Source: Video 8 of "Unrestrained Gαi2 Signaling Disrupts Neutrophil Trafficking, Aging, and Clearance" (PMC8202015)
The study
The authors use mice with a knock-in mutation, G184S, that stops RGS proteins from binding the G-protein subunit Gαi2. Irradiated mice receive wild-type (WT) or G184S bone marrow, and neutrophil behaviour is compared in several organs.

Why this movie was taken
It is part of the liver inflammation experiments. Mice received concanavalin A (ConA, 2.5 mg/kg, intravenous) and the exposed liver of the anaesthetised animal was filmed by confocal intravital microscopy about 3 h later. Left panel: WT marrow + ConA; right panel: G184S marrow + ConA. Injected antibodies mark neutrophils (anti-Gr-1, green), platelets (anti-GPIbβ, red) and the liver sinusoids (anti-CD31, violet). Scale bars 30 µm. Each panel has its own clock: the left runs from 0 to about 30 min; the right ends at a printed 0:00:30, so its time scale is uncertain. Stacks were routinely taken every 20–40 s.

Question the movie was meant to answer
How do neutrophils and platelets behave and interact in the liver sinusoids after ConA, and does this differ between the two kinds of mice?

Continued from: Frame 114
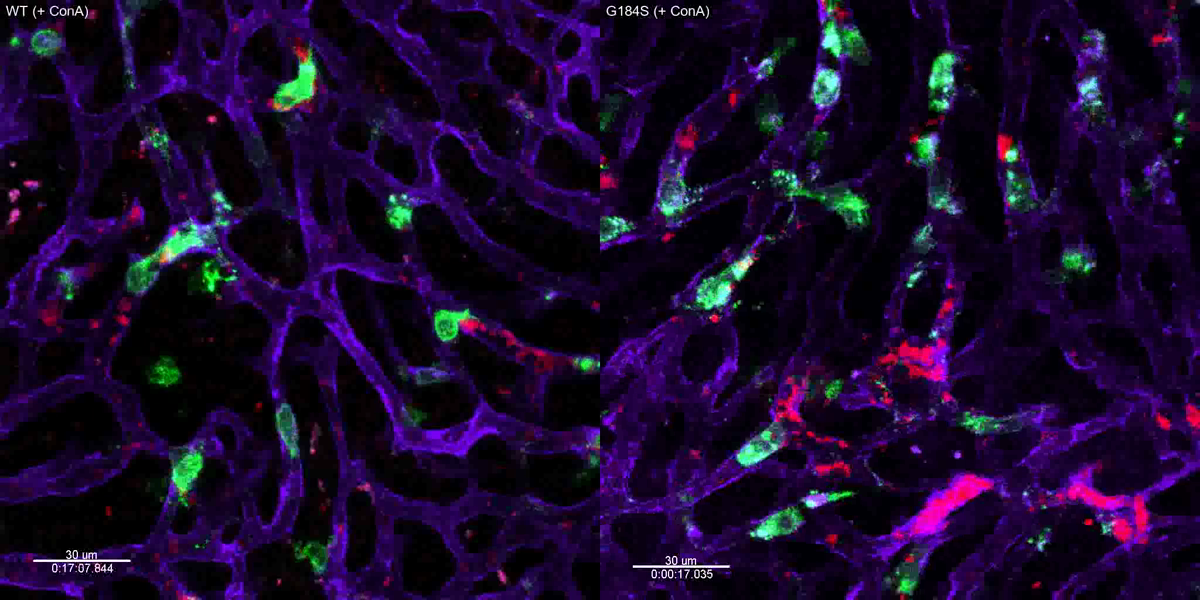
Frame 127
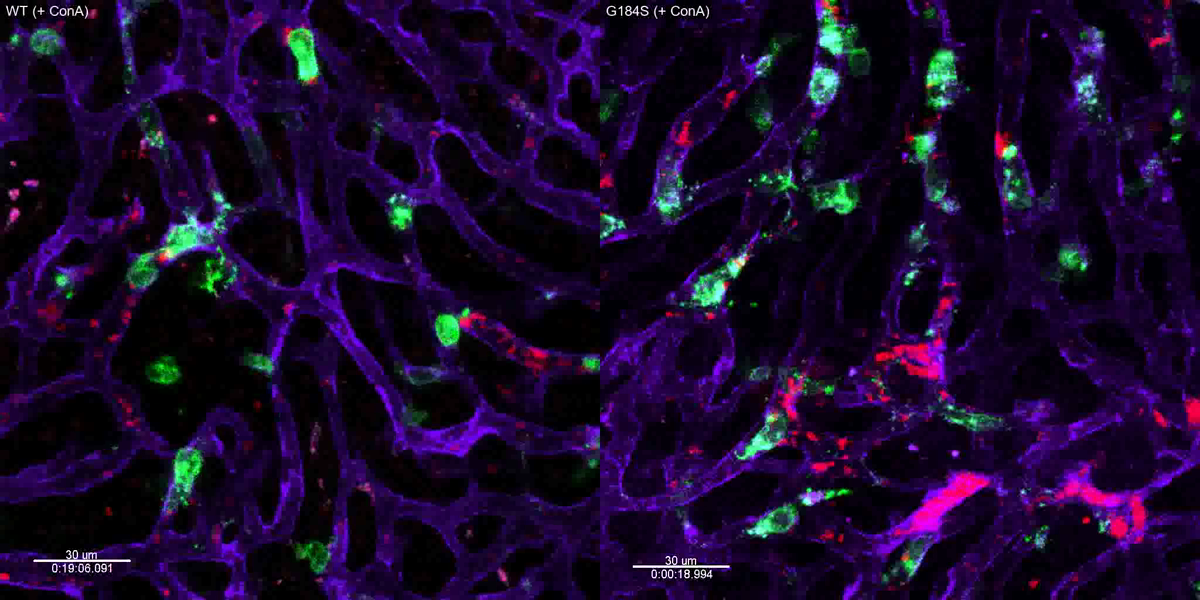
Two WT neutrophils change course, showing that polarity can reverse or turn within minutes. The cell that had bent its broad foot into the junction withdraws it over roughly the first minute, straightens, and within two minutes has backed about 10 µm up its sinusoid, with platelets at both ends. Its old front has become the rear, probably as actin and myosin activity swap ends; in confined neutrophil-like cells, weakly polarised cells reorient more readily than strongly polarised ones (PMC8595366). The crawling neutrophil runs about 20 µm at a fairly even pace over some 100 s, then rounds up and turns sideways against the sinusoid edge. Its Gr-1 outline shrinks there; it may be entering a branch out of depth, and extravasation is possible but not shown. The tailed neutrophil stays stalled beside its growing platelet train, but a small Gr-1-positive bead pinches off its tail end, probably shed membrane.

In G184S, the fan-shaped body loses its visible neck and compacts, leaving a star-shaped Gr-1-positive body, perhaps membrane torn off during rear release, another cell, or a thin connection no longer resolved. The neutrophil near the central platelet mass advances a few micrometres into contact with it. That mass remodels while the largest aggregates stay anchored.

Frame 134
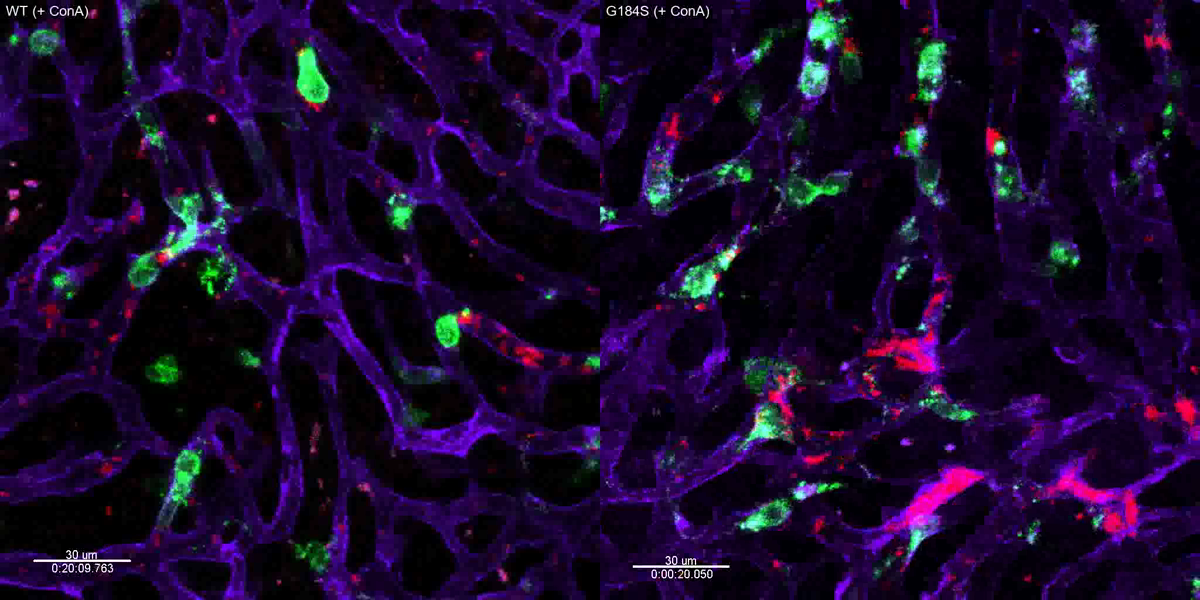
A WT neutrophil that had just reversed turns back again, so its polarity is labile rather than set by flow or by the platelets at both its ends. Over the minute it slides roughly 7 µm back toward the junction, narrowing behind and swelling in front, as if contents are squeezed forward. The neutrophil that turned sideways shrinks further and lies off the CD31-marked wall; extravasation or departure from the imaged depth both remain possible. A clustered neutrophil pushes a lobe up a branch. The tailed cell stays stalled, with platelets now covering about 50 µm² of the sinusoid behind it, so WT platelets are accumulating there too.

In G184S, the star-shaped body shifts about 10 µm along its sinusoid and becomes more compact, so it is more likely a motile neutrophil, or part of one, than shed membrane. The former fan re-extends toward that side and becomes dumbbell-shaped. Near the central platelets, one neutrophil draws in its tail toward them, while a dim Gr-1-positive cell broadens alongside, perhaps arriving from another depth. Another fans out against the edge of a large aggregate. The largest aggregates stay anchored.

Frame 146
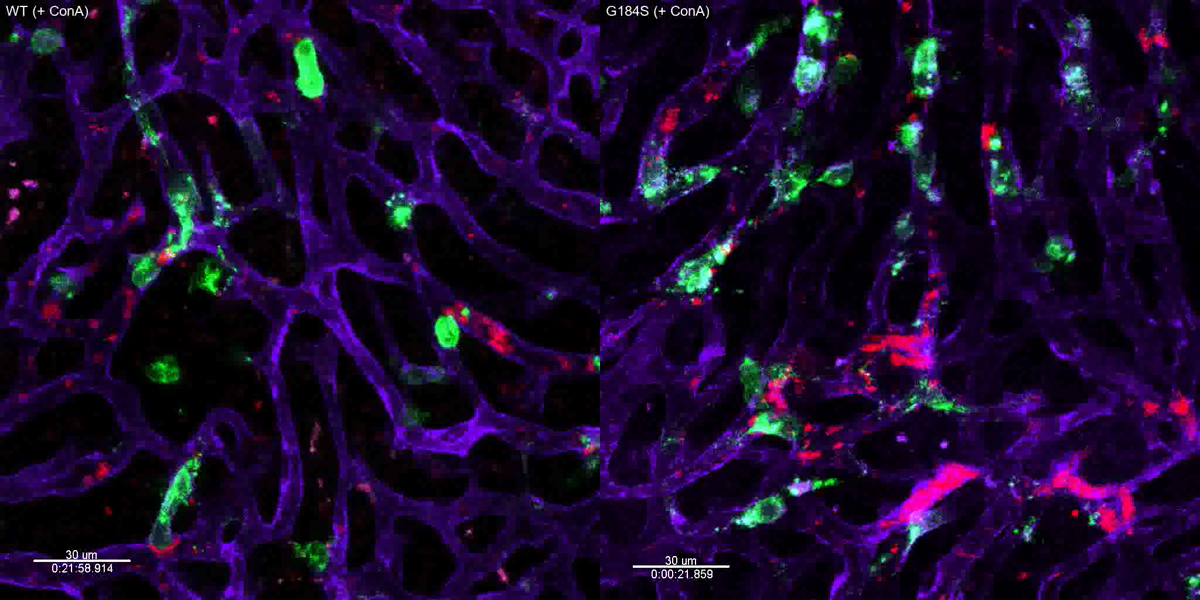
A WT neutrophil near the junction keeps switching direction without making net progress. It backs about 6 µm away within the first 20 s, returns over the next minute, then draws back again, so its front and rear are probably competing rather than stably set. Beside the sinusoid loop, the outline shared by two WT neutrophils narrows above and draws out downward, a dimmer part leading by several micrometres and finishing against platelets. The sideways-turned cell fades from view, which departure from the imaged depth would explain as well as extravasation. The tailed neutrophil stays stalled while the platelets behind it gather into one cluster, the largest seen in this liver.

In G184S, the dumbbell's neck thins until its halves look separate, one small and rounded, the other angular. Their sizes, about 28 and 74 µm², match the two neutrophils that joined earlier, so these are most likely the same two cells parting. The star-shaped cell stretches on along its sinusoid until it meets a lodged neutrophil, leaving speckles. Beneath the central aggregate a neutrophil spreads side processes, while the dim cell nearby narrows and brightens. The largest aggregates stay anchored.

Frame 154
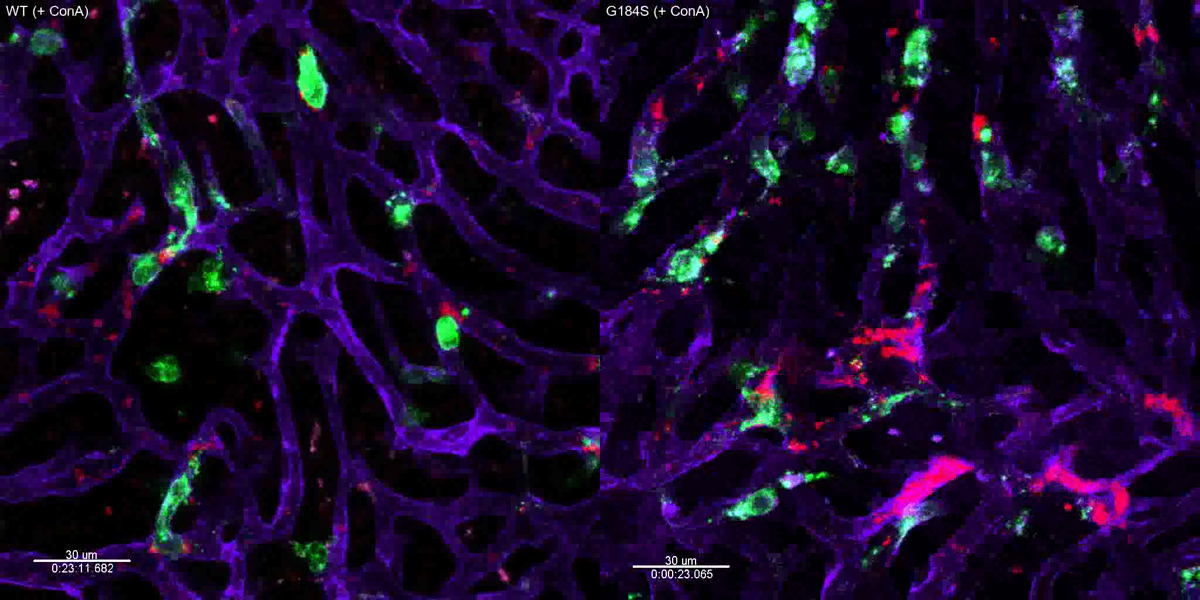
The tailed WT neutrophil stays arrested even though most of its neighbouring platelets depart. The platelet cluster beside it, which had built up over more than 15 minutes, clears within about half a minute, leaving a small cap at its pole next to the Gr-1-positive bead pinched from its tail. The bulk cluster was therefore not what held the cell; integrin adhesion or the residual cap could. Blood flow may have carried those platelets off, or they left the imaged depth. The WT neutrophil that keeps reversing backs about 5 µm, then returns slightly past its start, platelets shifting along its edge.

In G184S, the two halves of the "dumbbell" separate widely without a visible link, as expected of two cells that had only been touching. Beneath the central aggregate, the neutrophil with side processes narrows into a strand along its sinusoid, probably settling on one leading edge. The dim cell curves around nearby platelets, and the neutrophil below then draws in its pointed process against them. Elsewhere, the formerly star-shaped cell slips past a lodged neutrophil and on down the sinusoid, about 40 µm in five scans. The largest aggregates stay anchored.

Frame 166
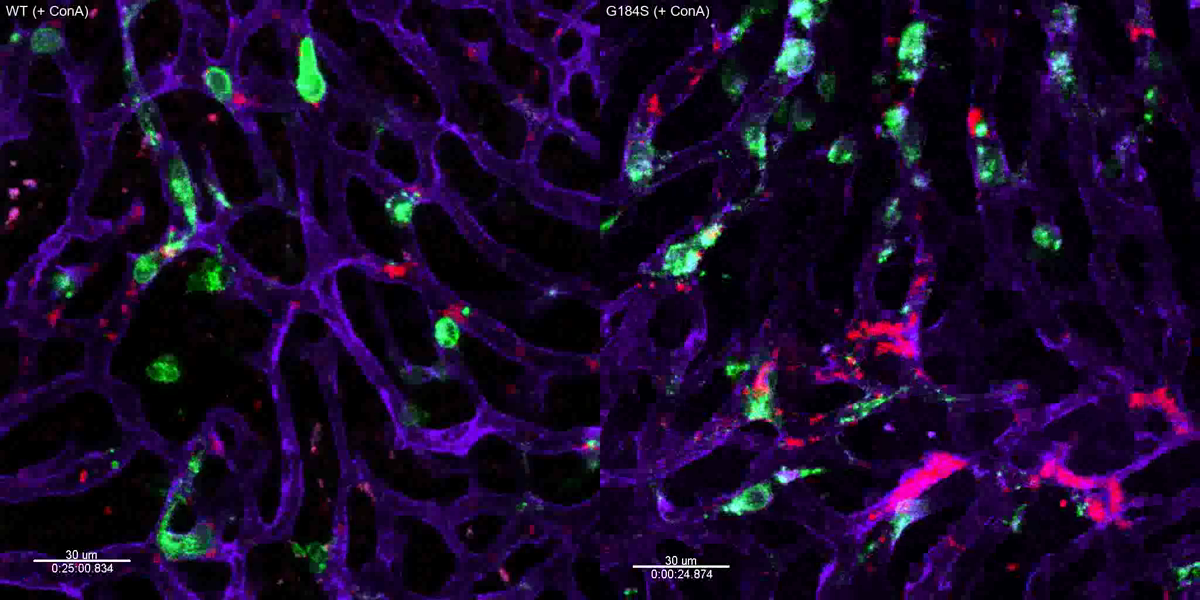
Neutrophils in both livers are gathering their bodies toward one end. In WT, the joined pair beside the sinusoid loop pours downward over about a minute, leaving a thin strand above and a broad foot across the sinusoid below, probably through actin-led spreading with delayed rear release. The repeatedly reversing neutrophil backs roughly 7 µm, then swells again toward the junction. Nearby, a dim neutrophil comes into view within about 40 s, brightens and advances about 6 µm; platelets first cap its advancing side but end behind it. It probably entered the imaged depth. A new platelet cluster lodges in another sinusoid and persists for nearly a minute, so WT platelets can still accumulate locally. The tailed neutrophil stays stalled.

In G184S, the neutrophil against the central platelets narrows into a compact column, keeping contact, while the curved cell beside it reduces to a small Gr-1-positive patch, contracted or partly out of depth. The strand-like neutrophil slides several micrometres along its sinusoid, and the fast-moving, formerly star-shaped cell reaches the field edge. The largest aggregates stay anchored.

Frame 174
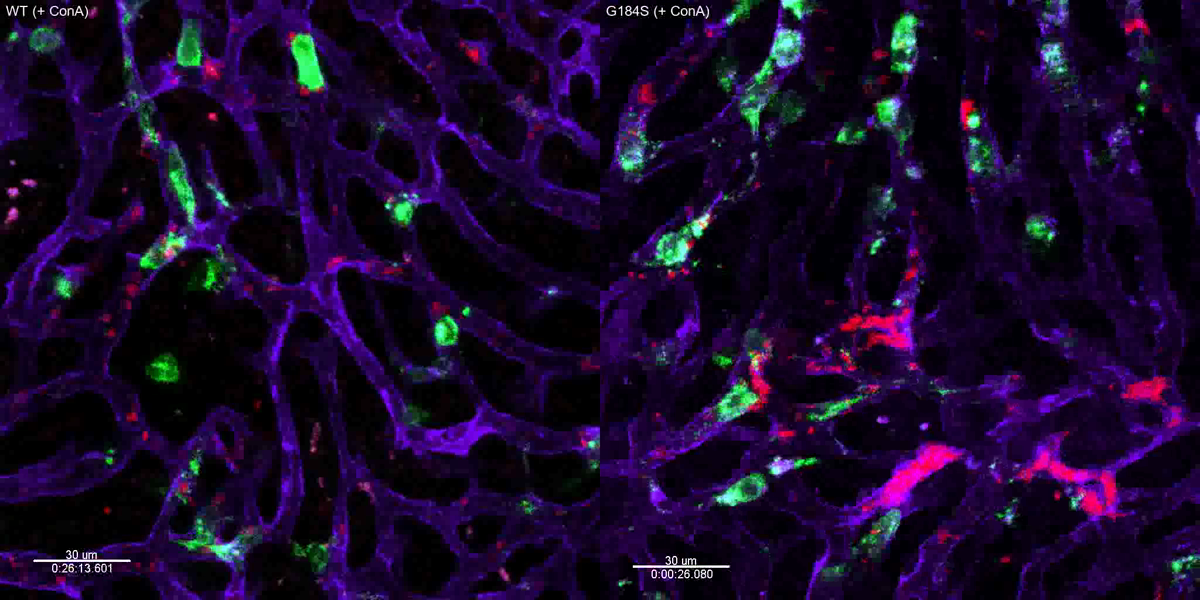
Platelet contact in both livers is again being made and broken while neutrophils keep moving. The WT neutrophil that recently came into view crawls steadily, about 15 µm in just over a minute, turning up a branch and lengthening into a rod with platelets trailing. The repeatedly reversing cell thickens its former tail and withdraws its junction end about 4 µm, so its polarity has flipped again. By the loop, the pair's strand breaks into Gr-1-positive patches that stay on the wall while the foot thins sideways, perhaps spreading as the two cells part. The newly lodged WT platelet cluster stretches after about 40 s and disperses, suggesting loose adhesion. The tailed cell loses its remaining platelet cap too, yet stays stalled.

In G184S, the compact neutrophil first spreads a broad foot below the central platelets, then moves several micrometres down the adjoining sinusoid, platelets folding beside its rear. A dim Gr-1-positive body reappears above them, favouring a depth change over contraction for the faded neighbour. Another neutrophil draws away from a large, still-anchored aggregate.

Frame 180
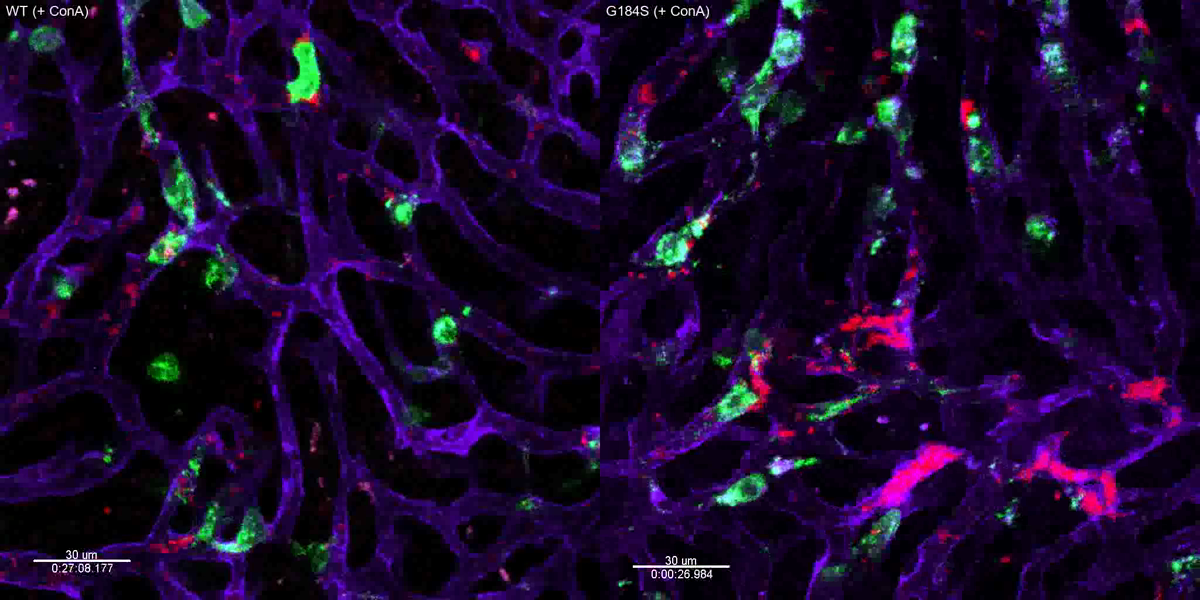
The WT neutrophils keep crawling and changing shape, showing that local platelet contact need not stop them. The recently arrived rod-shaped cell continues up its branch, about 9 µm, to the field edge, leaving its trailing platelets behind. The repeatedly reversing cell broadens its junction end after roughly the first half minute, narrows at the other, then bends into an arc reaching about 4 µm further toward the junction. Platelets touch both ends, so its polarity has probably flipped yet again.

By the loop, the thin foot thickens into two upright lobes and a platelet streak appears beside it. The lobes, about 75 and 55 µm² when first resolved, are each the size of a neutrophil, so they are probably the two cells that met here about eleven minutes earlier, drawing apart. The tailed neutrophil rounds slightly but stays stalled.

The G184S panel repeats one scan throughout, so its stillness is not evidence of arrest.

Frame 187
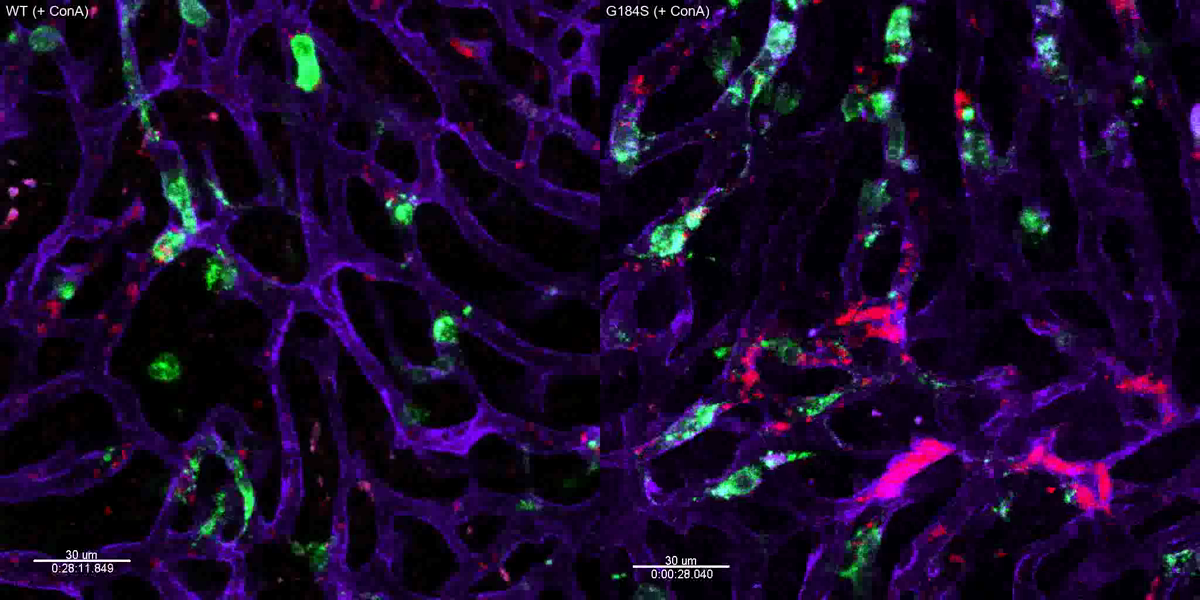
A G184S neutrophil breaks away from the central platelets, and it is the same cell that left them around printed 0:07 and later came back, so it shuttles rather than staying trapped or fleeing. It lengthens and slides about 15 µm down its sinusoid in two steps, its rear pulling clear while the platelets stay behind as a thin, bent string. The dim neutrophil above them extends sideways along the platelet-lined branch, probably probing or crawling there, and another shifts several micrometres away from a large aggregate. The largest aggregates stay anchored, so the moving neutrophils do not visibly dislodge them.

In WT, the repeatedly reversing cell withdraws its junction end about 6 µm within half a minute and loses the platelets at both ends. It then pushes part of the way back; its instability therefore does not depend on visible platelet contact. By the loop, one of the two neutrophils stretches into a long strand up the far limb as the platelet streak clears, while the other stays put. The tailed neutrophil stays stalled.

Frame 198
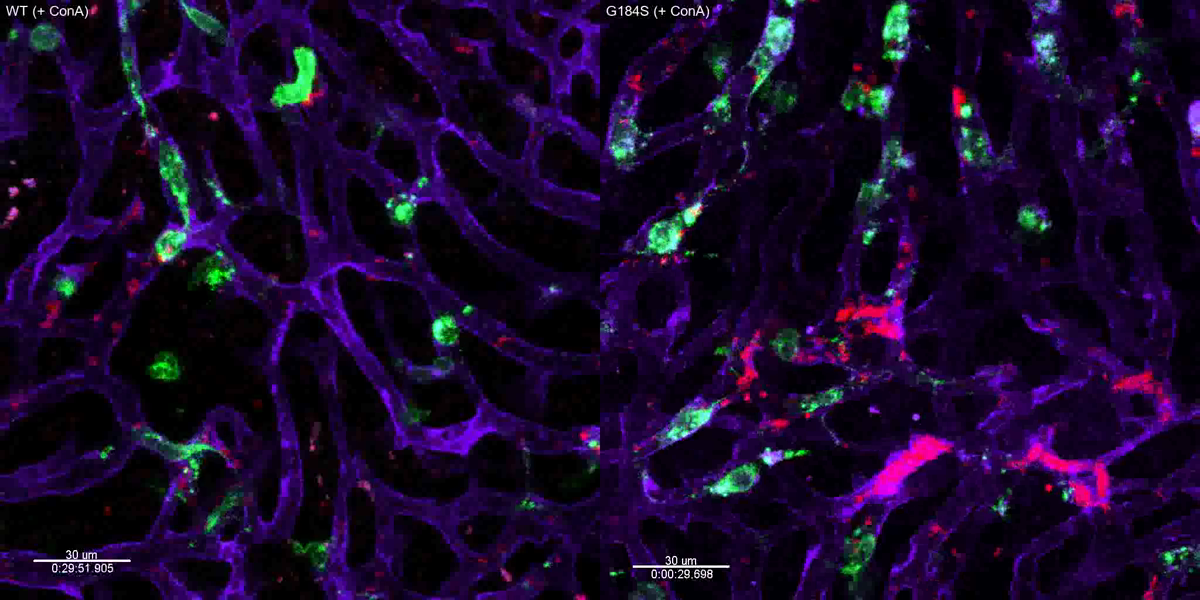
A WT neutrophil lets one of two competing fronts take over, at least for the moment. The repeatedly reversing cell pushes its end about 4 µm toward the junction within 20 s, spreads a foot with platelets on both sides, splits it into two lobes, then bends into one, extending sideways while platelets remain along its opposite edge. Probably one actin-rich protrusion outcompeted the other.

By the loop, the strand-like neutrophil leaves the far limb, rounds the apex and reaches into the adjoining sinusoid, its front advancing roughly 20 µm. The lobe below stays put, strengthening the two-cell reading. A clustered neutrophil slides several micrometres upward, its lower end thinning. The tailed cell remains stalled.

In G184S, the dim neutrophil on the platelet-lined branch withdraws its sideways extension and rounds up, so that probing was reversible. The largest aggregates stay anchored. Across these single fields, the clearest difference is persistent platelet aggregation with greater neutrophil crowding; both genotypes crawl, but speeds remain incomparable.

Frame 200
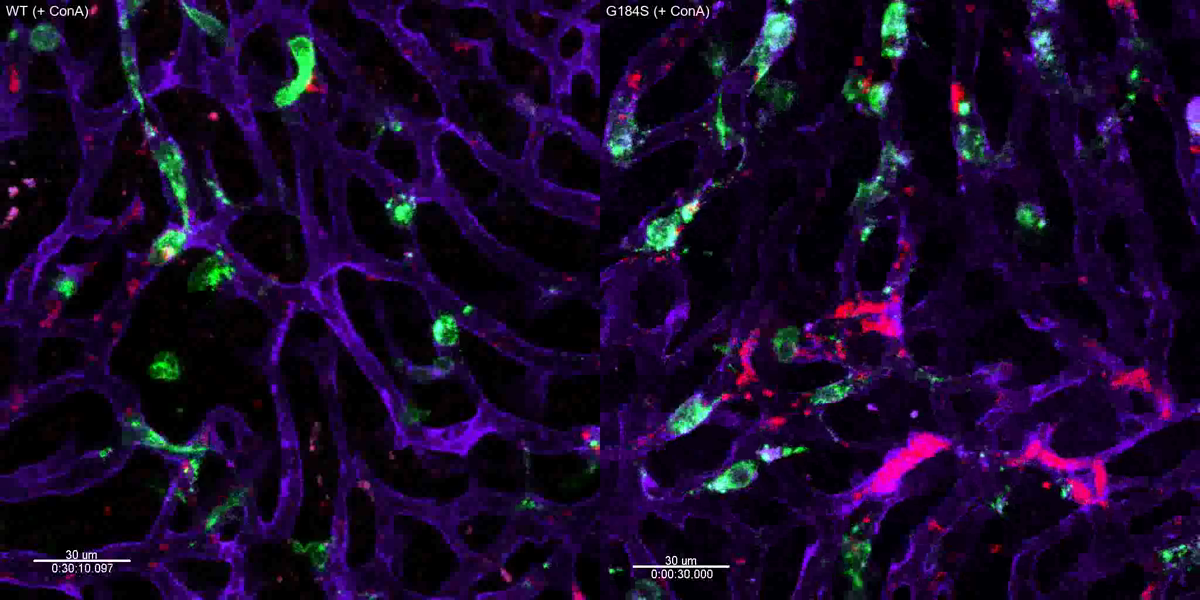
Neutrophils in both livers end the movie by drawing in extensions rather than travelling, in a single step. In WT, the repeatedly reversing cell pulls back its sideways foot and becomes a smooth, curved rod, while its opposite end extends about 3 µm; platelets still touch its side. That front was transient too, probably because actin-driven protrusion gave way to local contraction. The tailed neutrophil remains stalled.

In G184S, the neutrophil that had slid away from the central platelets draws in its far end by roughly 5 µm and becomes compact, so its outward run has at least paused. A nearby neutrophil shortens similarly, consistent with myosin-driven contraction. Higher up, a thin Gr-1-positive strip appears where only small patches showed before, perhaps a cell extending or entering the imaged depth. The largest platelet aggregates stay anchored, so neutrophil remodelling continues around a stable obstruction, if flow is indeed blocked there.

